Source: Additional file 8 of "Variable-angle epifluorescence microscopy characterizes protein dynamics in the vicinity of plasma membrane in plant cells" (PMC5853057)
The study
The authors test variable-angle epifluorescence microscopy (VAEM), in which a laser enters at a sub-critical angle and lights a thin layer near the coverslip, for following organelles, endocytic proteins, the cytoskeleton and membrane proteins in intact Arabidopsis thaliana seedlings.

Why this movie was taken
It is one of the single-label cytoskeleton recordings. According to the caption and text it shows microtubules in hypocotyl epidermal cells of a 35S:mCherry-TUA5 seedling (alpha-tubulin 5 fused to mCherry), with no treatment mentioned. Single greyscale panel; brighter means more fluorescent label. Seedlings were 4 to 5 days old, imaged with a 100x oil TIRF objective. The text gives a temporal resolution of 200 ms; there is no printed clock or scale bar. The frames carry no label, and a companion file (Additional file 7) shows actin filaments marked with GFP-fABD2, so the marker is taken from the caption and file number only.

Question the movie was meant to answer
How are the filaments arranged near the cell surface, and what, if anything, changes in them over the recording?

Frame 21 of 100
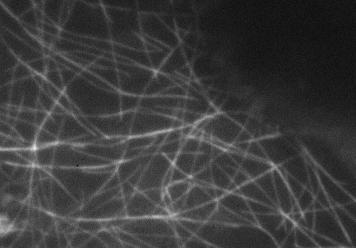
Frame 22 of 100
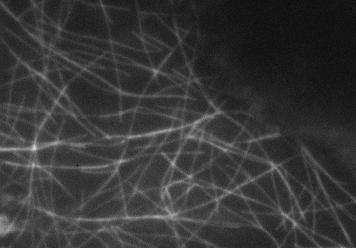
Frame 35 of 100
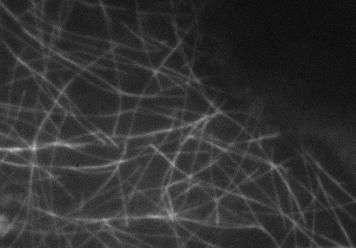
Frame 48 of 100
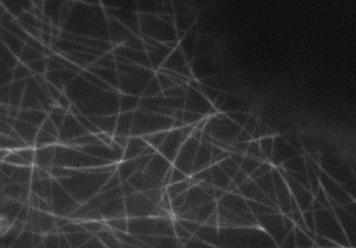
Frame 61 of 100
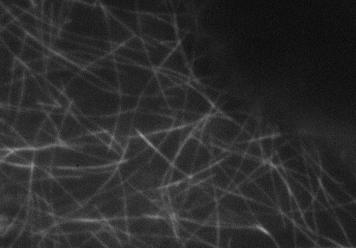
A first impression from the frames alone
A curved filament opens a gap in mid-length, and its two sides then behave differently, as after severing. Seen: around frames 34 to 37 the strand looks continuous from the junction, round its bend and on toward the upper margin. By about frames 43 to 51 its middle is missing. The lower piece has receded toward the junction, while the distal piece remains and keeps extending at its far tip through frame 100. Established: when katanin cuts a plant microtubule, the new plus end often shrinks while the distal fragment keeps its growing tip. Inference: this may be the best severing candidate in the movie, although the summary says severing was not seen. Two overlapping microtubules, with only the lower one shrinking, could look the same.

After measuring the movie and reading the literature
Two overlaid microtubules, one shrinks: no cut seen
The one strand that seemed to break in the middle is best read as two microtubules lying on top of each other: the shorter one grew along the longer one and then shrank back, leaving the longer one dimmer but with no visible gap.

The first reader saw one curved cortical microtubule lose its middle between frames 34 and 51 and suggested a katanin-type cut. Three things could not be tested here: label per microtubule, filament polarity, and katanin itself. Nor can the event be repeated, because the paper has no other microtubule movie. What follows concerns one strand in one movie.

The shrinkage and the growing far tip are real. The gap is not seen. I traced the strand and measured its contrast against both flanks. Over frames 46-60, at 14 positions where no other filament crosses, contrast stayed above every matched reading from empty cell surface in 210 of 210 cases (lowest 7.6; null maximum 6.6). An artificial gap put into the same data dropped the reading to 0.9-2.1, so a real gap would have shown.

What does disappear is a second layer of brightness. At 9 of 10 positions the contrast rises and falls by a factor of 2.0-2.8; at the tenth, the apex, by 1.5. The bright front moves outward, reaching 66 px at frame 22 and 75 px at frame 35, then runs back to the junction by frame 54. It returns several times faster than it advanced: about 4 px/frame against 0.6, or 1.1 by a second fit. In the kymograph this is a wedge over a continuous dim band. Drift, bleaching and the two brightness steps do not produce such a front.

The simplest reading is two microtubules: a shorter one grew along a longer one, then shrank. The first reader named this rival, and the test that would refute severing, an intensity step before frame 34. That step is there. Still inferred are one level per microtubule, the moving end being a plus end, and any cause for the reversal. Ratios of 2.7-2.8 at 66-70 px are higher than a clean doubling, so more than two filaments are possible. Continuity beneath the crossings cannot be read.

Supplementary Fig. S5 uses this field, and its kymograph E matches mine: the same wedge, crossings and growing tip. The match is mine; the caption does not name the filament. The caption does not mention the wedge and the text says no obvious assembly or disassembly was seen.

The behaviour is ordinary. Growth then rapid shrinkage, and growth alongside another microtubule, are established in Arabidopsis; severing with loss of the lagging half is also known, but is not shown here. Nothing is left as new beyond the reading of a panel already published.

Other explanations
1. Severing of a single filament, lagging half depolymerising (the first reading, about 2%). For: recession to the junction with a surviving, growing distal piece. Against: no gap in 210 of 210 position-frames where an implanted gap is detected; the intensity step is present before frame 34, which the first reader said would refute it.
2. Severing of the shorter microtubule near its tip (about 2%). For: cutting often triggers shrinkage. Against: no bright remnant stays beyond the front (71-79 px falls from 17 to 11-12); no crossing filament is seen at 75 px. A very short remnant would be unresolved.
3. Focus, drift or bleaching (under 2%). Against: drift is negligible; the front travels and is sharp, and the strand at 76-100 px does not dim with it.
4. Sideways unzipping of one filament (about 1%). Against: the ridge stays on one line and no displaced copy is seen.

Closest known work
Nearest: PMC5853057 (source, opened), Fig. S5E, which appears to plot this same event without interpreting it. Left as new: nothing beyond reading that panel as two microtubules.
PMC5443160 (opened, passages): Arabidopsis kymographs; Col-0 plus-end growth 7.41 and shrinkage 18.7 um/min, severing absent in ktn1-2. Same: growth, then fast shrinkage. Differs: calibrated, many microtubules, mutant.
PMC4715342 (opened, passages): a microtubule meeting another at a shallow angle grows alongside it; about 87% of catastrophes are associated with encounters. Same: growth alongside, then shrinkage. Differs: no crossing is seen at this reversal.
PMC7290007 (opened, passages): individual microtubules and MAP65-2 in hypocotyl bundles by superresolution kymograph.
PMC10095862 (opened, passages): review; after severing at crossovers lagging halves largely depolymerise. This is the first reader's model; the required gap is missing here.

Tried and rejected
The first path was up to 4 px off near the junction; redone with a traced ridge. The first null sampled random directions and touched neighbours (99th percentile 10.3); replaced by a matched, strict null plus an implanted gap. Its 1,752 readings overlap in space and time, so they are not independent. Calibrated speeds were not claimed: Fig. S5's bar gives about 0.126 um/px by eye, Additional file 1 gives 0.16 um per camera pixel, and with 200 ms either makes growth and shrinkage far faster than published, so the stated clock may not apply to these frames (inference). Front jumps at frames 13-14, 21-22 and 41-42 fall at or near crossings or a brightness step and are not read as biology. The actin movie is not comparable.

